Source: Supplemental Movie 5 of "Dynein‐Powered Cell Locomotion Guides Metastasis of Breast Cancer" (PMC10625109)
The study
The authors film human breast cancer cells on collagen micropatterns and use drugs to test what myosin and microtubule motors contribute to adhesion, protrusion and migration. The pattern is a rhomboid grid of 1 µm-wide collagen type-1 lanes, 15 µm pitch, crossing at 22°, printed on polyacrylamide gel.

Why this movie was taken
It is the sequential drug test. Metastatic MDA-MB-231 cells on a rigid grid (G′ = 55 kPa) were pretreated with blebbistatin (inhibits non-muscle myosin II; 25 µM, about 12 h), then dynarrestin (prevents dynein-microtubule interaction; 50 µM) was added on top. The exact moment of addition relative to the first frame is not stated. Single panel, greyscale transmitted light, no fluorescent cell marker. Green lines in the upper right quadrant show the collagen grid, drawn in only part of the field; the grid's long axis runs vertically. Clock in hours:minutes, 00:00 to 01:14, 75 frames, about 1 min apart. Scale bar 100 µm.

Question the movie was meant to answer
What, if anything, happens to the shape, protrusions, attachment and movement of myosin-inhibited cells when dynein is also inhibited?

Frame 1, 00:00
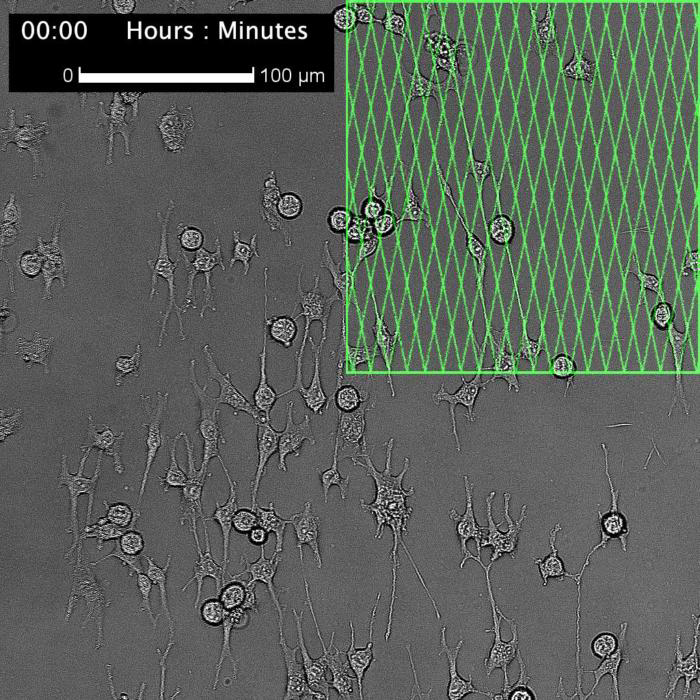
These MDA-MB-231 cells can adhere only where integrins find collagen, so the 1 µm lanes dictate where they anchor and extend. Normally actin polymerisation pushes protrusions out along such lanes, while myosin II tensions the cortex, pulls on adhesions and retracts the rear. Microtubules add a second mechanical system: dynein, a minus-end-directed motor, carries cargo and, when anchored at the cortex, can pull on microtubules. With myosin II already inhibited by blebbistatin, adding dynarrestin asks whether dynein is what still supports spreading, protrusion and movement.

At this point most cells are attached and spread in a branched, almost neuron-like form. Small bodies send thin processes, some tens of micrometres long, mostly along the grid's long axis, and several cells fork onto neighbouring lanes. This fits low contractility, in which protrusions persist because retraction is weak: in the study's blebbistatin-only film at the same stiffness, cells grow into this branched form over hours and keep it. A minority are round and refractile, some still tethered by thin processes; they could be mitotic, poorly attached or dying, and one frame cannot distinguish these. Because the time of dynarrestin addition is unstated, this is a starting reference, not necessarily a dynein-active baseline, and movement cannot yet be judged.

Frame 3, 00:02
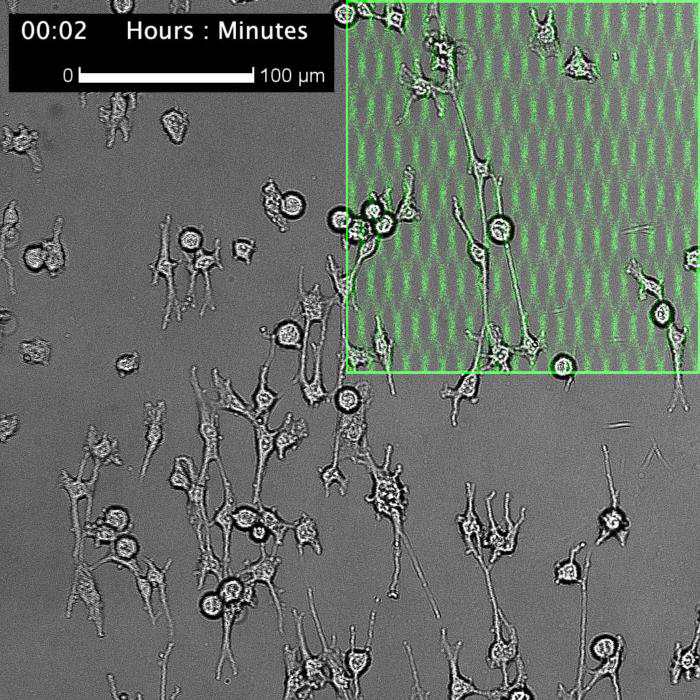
The cells have begun to pull in: processes shorten at many places at once while most bodies stay put, so this is widespread loss of spreading rather than migration. The large multi-branched cell shortens one long process by roughly 20 µm, mostly in the second minute, and smaller star-shaped cells become compact. Near the round, tethered cell on the right, a branched connection intact at 00:01 has parted by 00:02, leaving a straight strand, as if released from tension. A focus shift thickens outlines and blurs the grid, but cannot explain this parting or the displaced tips.

Retraction is therefore less disabled than my first note implied. Tips probably lose adhesion or internal support, and membrane and cytoskeletal tension then draws them back; residual myosin activity could contribute. The near-synchrony suits dynarrestin removing dynein-dependent microtubule support, but a disturbance from drug addition remains possible. Some long processes persist, so detachment is incomplete.

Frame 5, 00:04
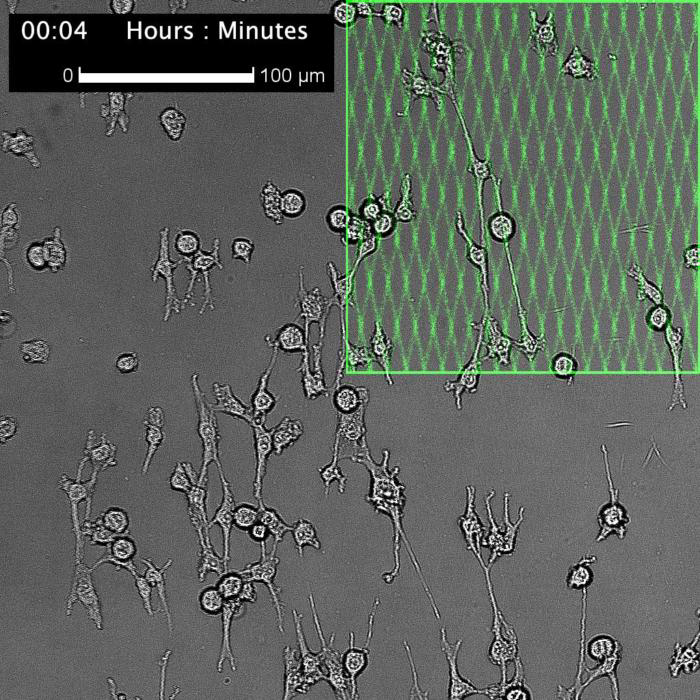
Dynein- and myosin-inhibited cells keep drawing in their processes, but now mostly by several micrometres each, more slowly than in the earlier burst. The large multi-branched cell pulls its shorter lower process up about 10 µm, and the tip rounds into a bulb and bends by 00:04. That suggests a released, slack tip collecting membrane and cytoplasm, like retraction bulbs on detached neurites. Its neighbouring long, thin process still reaches almost as far, so anchorage is probably failing tip by tip.

The small star-shaped cell beside the parted connection on the right rounds up and slides about 7 µm sideways onto the upper end of the strand, while its own hooked process shrinks. A short side branch already joined it to that strand, so it is probably being reeled in along this surviving link rather than crawling; the larger round cell above keeps its tether and barely moves. One round cell below them shows a bar across its middle, probably condensed chromosomes, so some round cells are likely mitotic rather than losing their grip. Most other bodies hold position, and long processes linking cells survive. Detachment therefore remains local, without clear directed migration.

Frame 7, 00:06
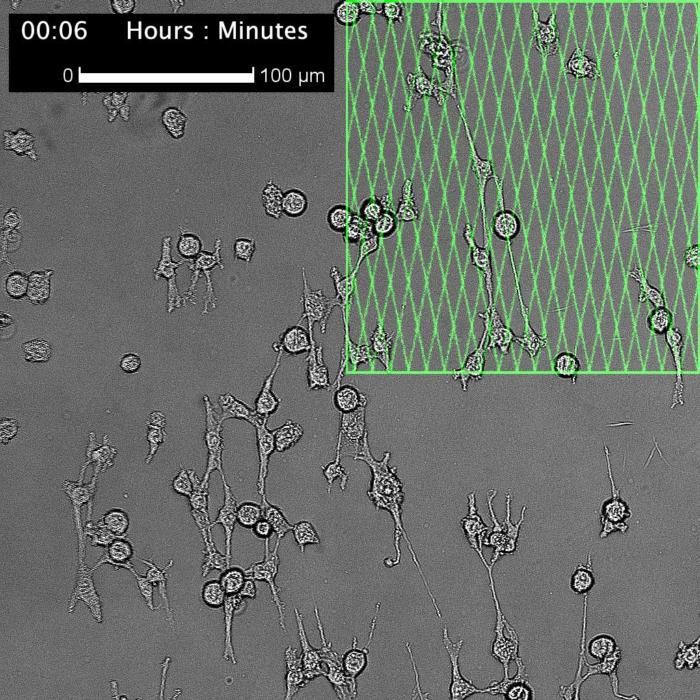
Doubly inhibited cells keep losing their distal anchorage, and in some places cell bodies now move along with their processes. The large multi-branched cell draws its bulb-tipped process up another 8-9 µm, leaving the end hooked, while its long thin neighbour still holds. In the network to its left, one cell's upper process shortens by about 11 µm. The lowest cell of the chain crossing the marked grid retracts its lower process while its body shifts about 9 µm toward its neighbours, steadily over both minutes. That looks like an unbalanced pull: as one end lets go, surviving attachments probably draw the cell inward.

A rounded cell and its spread partner near the left edge behave differently. They stay put for a minute, then shift roughly 20 µm together in the next, and the partner becomes compact. This is too abrupt for ordinary crawling; sudden release with recoil or passive displacement fits better. Without myosin or dynein readouts, the force remains unresolved, and most other bodies hold position.

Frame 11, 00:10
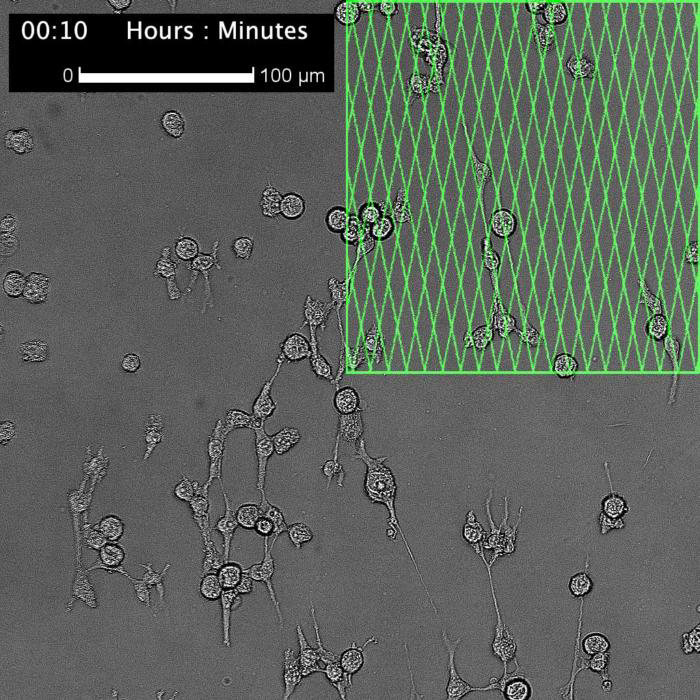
The doubly inhibited cells are still losing spread area, and their remaining links now work as elastic tethers that reposition whole cells. In the chain crossing the marked grid, the lowest cell gives up its foothold and is drawn about 15 µm toward its neighbours, mostly after 00:08. In the same minutes the middle cell shifts roughly 6 µm, and its bent process swings into line with the chain. The top cell's process withdraws from the cluster above. The large multi-branched cell draws its bulb up another 15 µm and its outline smooths, yet its long thin process still holds. At the upper edge, round cells enter abruptly at 00:09, more like passive displacement than crawling.

I see no sustained new protrusion. In axons, dynein is known to oppose actomyosin-driven retraction. A similar loss of support could act here, with residual myosin or passive tension probably supplying the pull. Fainter contrast may hide some thin strands.

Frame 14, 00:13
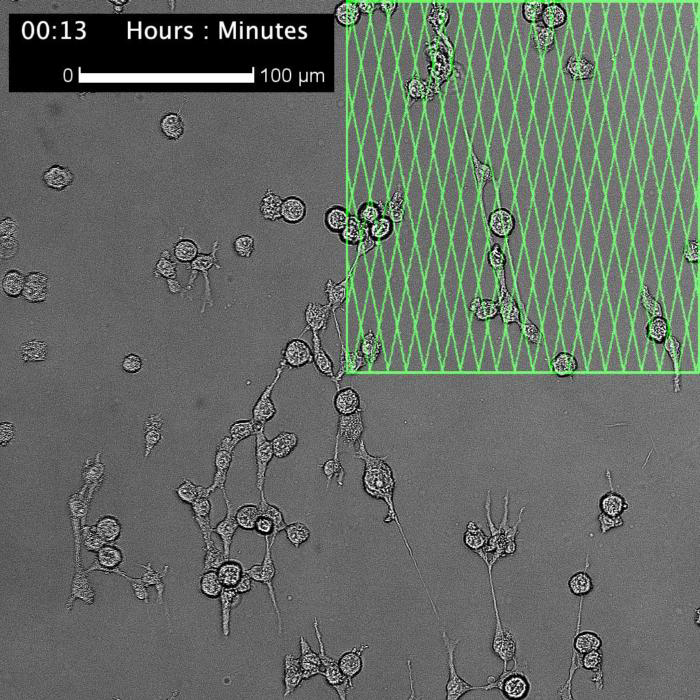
The doubly inhibited cells are now being gathered in by their neighbours as more footholds fail. At the lower end of the chain in the marked grid, one rounded cell moves steadily about 16 µm up beside its neighbour, which shifts roughly half as far. The third cell of this group hardly moves, and its link lengthens into line, so the pull seems to come from the anchored part of the chain. In the network to the left, an arched connection straightens, again as expected under tension.

The large multi-branched cell draws its bulb up another 9 µm or so, while its long thin process still holds, as do the star-shaped cluster's upper processes. Adhesion or internal support therefore fails unevenly.

A cell at the upper left now detaches completely. It was star-shaped at the start and had pulled in its last process by 00:08; in these three minutes it travels about 30 µm, accelerating each minute, without extending a protrusion. It crosses the lanes obliquely, so it has probably lost its grip and is drifting rather than migrating.

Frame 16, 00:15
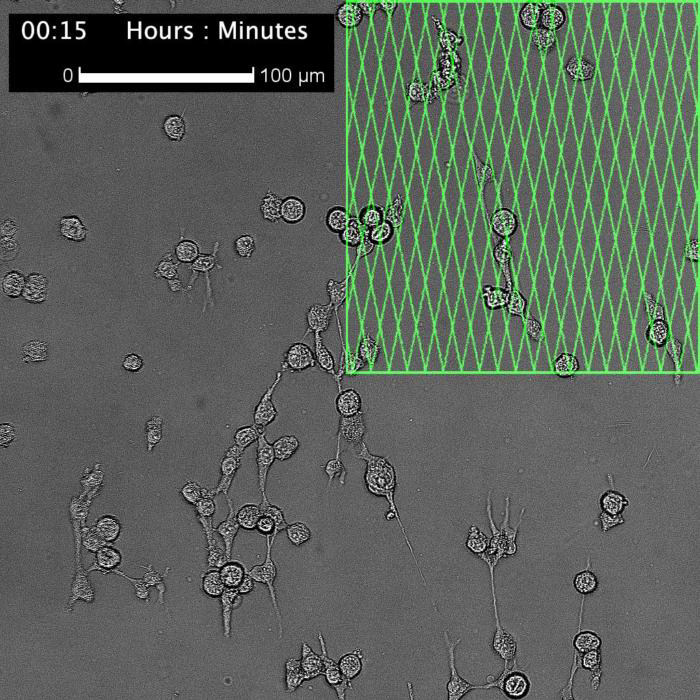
The doubly inhibited cells keep folding together as distal processes fail, and whole clusters now shorten. In the cluster at the top of the marked grid, the upper cell slides about 15 µm toward its neighbours over both minutes, trailing a thin process, while the lower end barely moves. Surviving cell-cell links probably pull it in once its outer grip weakens. In the chain below, the rounded cell moves another 9 µm up and inward, and its neighbour about 3 µm.

At the lower edge, one process shortens by roughly 12 µm, and a clustered cell draws in its upper process by 7 µm, mostly in the second minute. The large multi-branched cell's bulb now rises only about 2 µm, perhaps because little slack remains. Its long process and the star-shaped cluster's upper processes persist.

The detached-looking cell at the upper left covers about 30 µm, but no longer accelerates. At roughly 15 µm per minute without a protrusion, passive drift remains likelier than migration.

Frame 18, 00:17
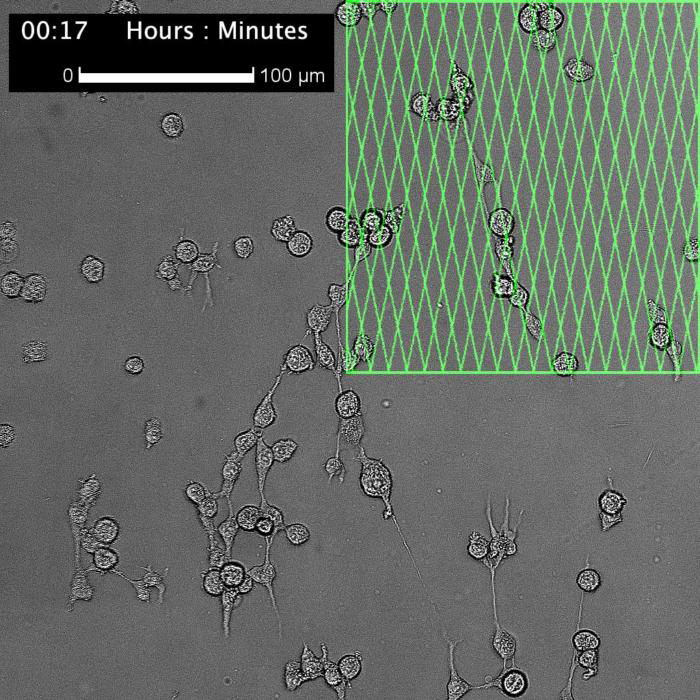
Dynein- and myosin-inhibited cells are still losing their grip, and a whole cluster now gives way. The cluster at the top of the marked grid gathers toward the chain below: its upper end slides about 7 µm in the first minute, then roughly 20 µm in the second, when its previously steady lower cells also move. This brings its underside to the tip of the thin process of the chain's stationary top cell. In the preceding minutes no strand could be followed across the gap between them, so recoil along a hidden tether is possible but not shown; failure of the cluster's last footholds is the safer reading.

Flow may contribute, because a weakly attached pair at the upper left also swings up to 20 µm in a similar direction, mostly in the second minute. The drifting cell nearby slows to about 9 µm per minute, still without a protrusion.

In the chain, the rounded cell is drawn another 8 µm inward. Processes at the lower edge shorten further, while the star-shaped cluster's upper processes remain anchored.

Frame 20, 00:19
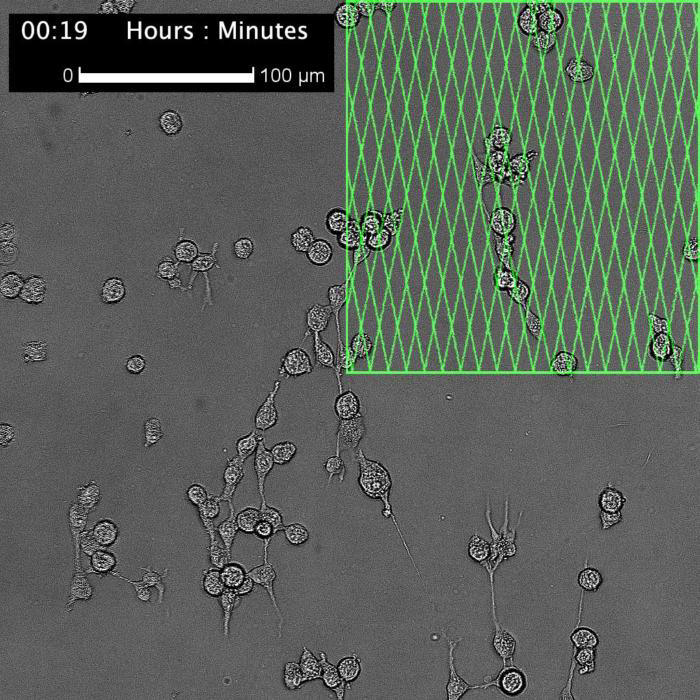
The freed cluster in the marked grid now swings down against the chain's top cell. It shifts roughly 30 µm in the first minute and another 15 µm or so in the second, turning as it comes alongside that cell, which stays almost in place. Loose cells drift the same general way, at about 6-9 µm per minute, and so does a tiny cell-free speck among them. A speck cannot crawl, so fluid is moving whatever has lost its grip: drug-treated cells let go, then passive forces carry them. The cluster outruns both the speck and the loose cells, so elastic recoil or a pull from a remaining link may add to the flow.

In the network on the left, a process linking two cells parts in the first minute, leaving a blunt end, yet neither body springs away, so both probably retain other anchors. The group at the right of the grid draws its upper tip in by about 9 µm. The star-shaped cluster's processes still hold.

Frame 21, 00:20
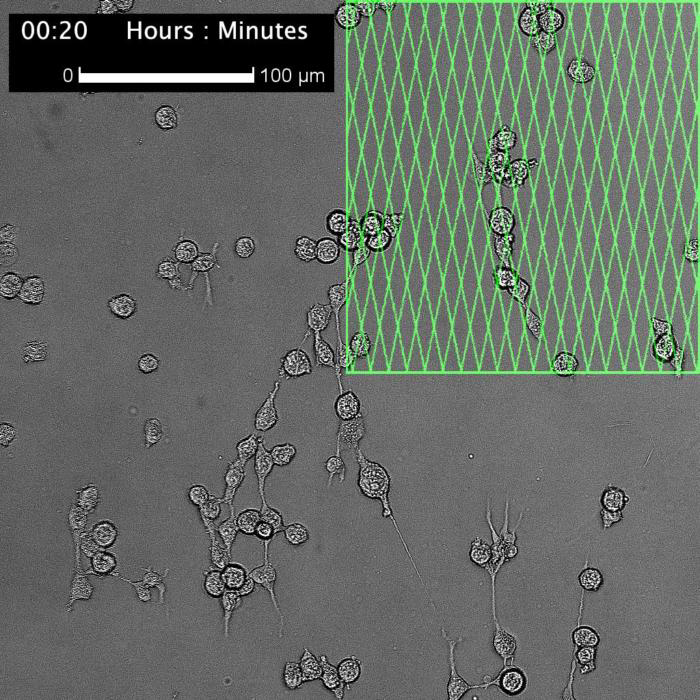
The doubly inhibited cells have mostly used up the burst of movement: the cluster released in the marked grid comes nearly to rest beside the chain's top cell, its bodies shifting only about 2-3 µm after some 15 µm in the previous minute. The chain itself barely moves, so remaining links and any new contacts probably now restrain the cluster.

The weakly attached pair to the left turns and travels about 5 µm until it sits against the neighbouring clump. Loose cells do not all move alike: one goes about 10 µm obliquely toward the network, the way a tiny cell-free speck also drifts, so it is probably carried by flow. Another shifts about 7 µm sideways and a third roughly 4 µm the opposite way; residual tethers or local eddies could explain these, and none extends a leading protrusion.

The large multi-branched cell's long process and the star-shaped cluster's upper processes still hold, so some adhesions resist 20 minutes of filming with myosin inhibited.

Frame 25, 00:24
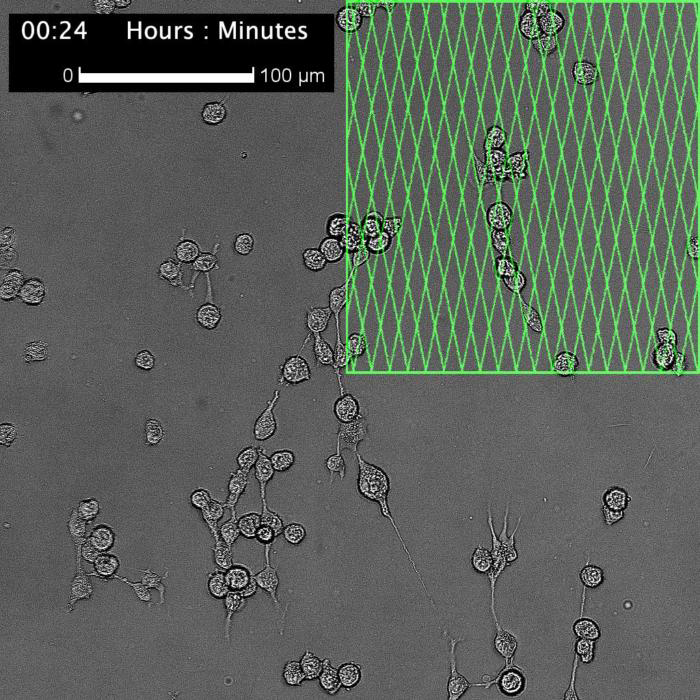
The doubly inhibited cells continue to contract, more slowly now, as remaining anchors give way a few micrometres at a time. In the chain crossing the marked grid, the rounded cell and its neighbour are drawn another 5-6 µm upward, while the lowest spindle cell follows only about 2-3 µm and its link stretches. It is therefore probably still gripping the collagen and resisting the pull. In the cluster above, side processes shorten and the bodies become more compact.

The network to the left folds downward by roughly 6-7 µm around its upper cells. The large multi-branched cell's bulb merges into its base, completing that retraction, yet its long thin process holds.

Two unattached cells behave differently: in the last minute both jump about 20 µm in much the same direction, and a tiny cell-free speck moves more than 30 µm the same way, while anchored cells stay put. A speck cannot crawl, so this is flow, not migration. One of the cells ends beside a star-shaped cell's process, but a single frame cannot show whether contact holds it.

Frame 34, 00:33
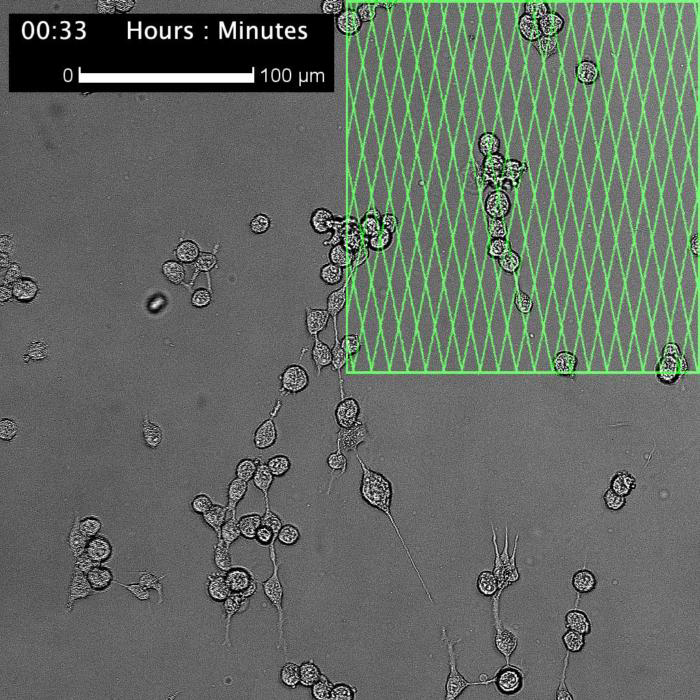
Doubly inhibited cells are still drawing together, and even long-lasting anchors are now slipping. In the marked grid, the chain shortens gradually from both ends: its large round cell and the rounded pair rise about 7 and 11 µm, while the cluster above sinks roughly 4 µm. The lowest spindle cell, which seemed to grip earlier, now follows by about 10 µm and rounds up, so its adhesion has probably weakened.

The star-shaped cluster drops about 10 µm toward its lower partner as its upper tips withdraw by a similar amount. The large multi-branched cell instead keeps its long process taut, and its body shifts 3-4 µm toward the tip. One cell low in the left network also moves about 8 µm outward and elongates, probably pulled by its own surviving anchor, although slow protrusion is possible.

Detachment becomes complete for another cell. A small cell beside the group at the left, star-shaped at the start but rounded and nearly still for some twenty minutes, comes free and moves about 15 µm in the last two minutes. A cell already adrift travels over 50 µm to the central clump within about four minutes, and another floats in below the left group. None leads with a protrusion, favouring flow.

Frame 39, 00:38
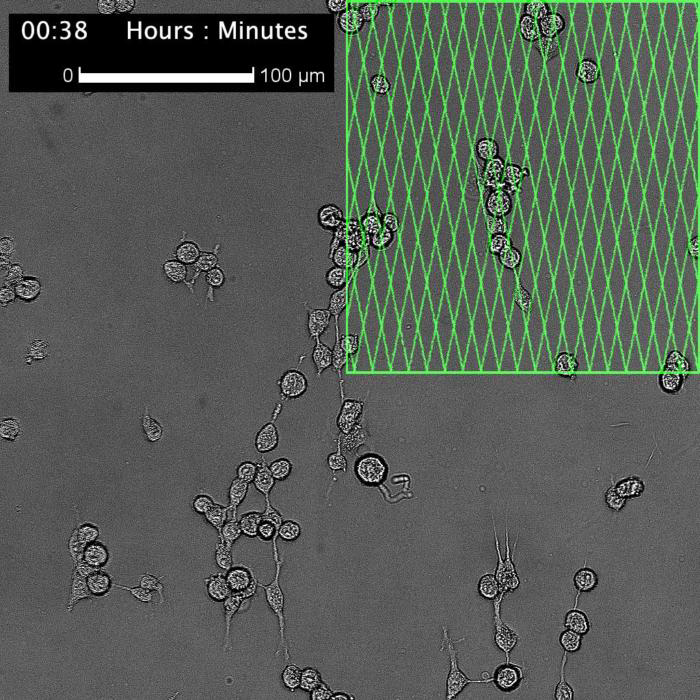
The doubly inhibited cells show how much tension a single surviving anchor can hold. The large multi-branched cell keeps its long process straight until 00:36. By 00:37 the tip has let go, and the body, stretched into a spindle, has rounded and recoiled about 7-8 µm toward its upper partner. Failure within a minute, after more than half an hour of holding, fits an adhesion detaching under load, and rapid rounding means cortical or membrane tension persists despite blebbistatin.

The freed process shrinks from about 60 to 45 µm in that minute, thickens and kinks, then folds further by 00:38 while shortening only slightly more. A relatively stiff core, probably bundled microtubules, may be buckling as the membrane collapses around it.

At the left, the loose round cell that floated in below the small group moves about 13 µm up against it in the first minute and stays, so contact can hold a drifting cell. The small cell that had just come free there instead floats roughly 100 µm steadily without a protrusion. On the right, the round cell of the tethered pair elongates from about 00:35, perhaps entering division. The star-shaped cluster's processes remain, and the chain in the marked grid barely changes.

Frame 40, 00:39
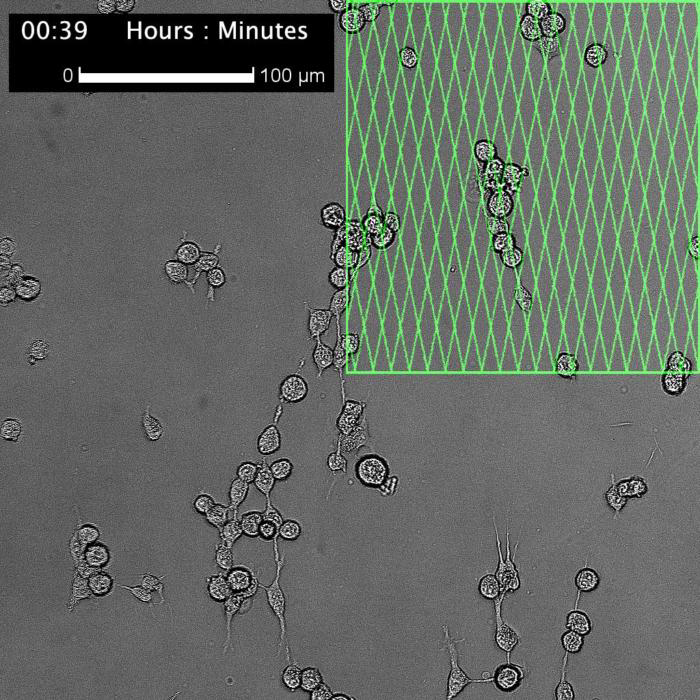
The doubly inhibited cell that lost its last long anchor now takes in the slack process. The process, still a loose hook reaching nearly 20 µm from the body at 00:38, is packed into tight folds within about 7-8 µm of it, while the round body hardly moves. With no grip at its tip, it can no longer transmit load to the collagen. Membrane and cortical tension is probably reeling it in, and the folding rather than smooth shortening still fits a core, perhaps microtubules, that buckles faster than it disassembles.

Anchored cells change little. The large rounded cell at the top of the left network sinks about 3 µm toward its partner as its short upper process follows, a small slip. The chain in the marked grid and the star-shaped cluster's processes hold. On the right, the elongated round cell shows blebs and the first hint of a waist, as cells do late in mitosis.

Two round cells above the chain move about 23 and 11 µm in a similar direction without protrusions, again favouring flow. The first was already adrift; the second was star-shaped at the start, rounded where it stood and only now leaves its place, so complete detachment can follow rounding by many minutes.

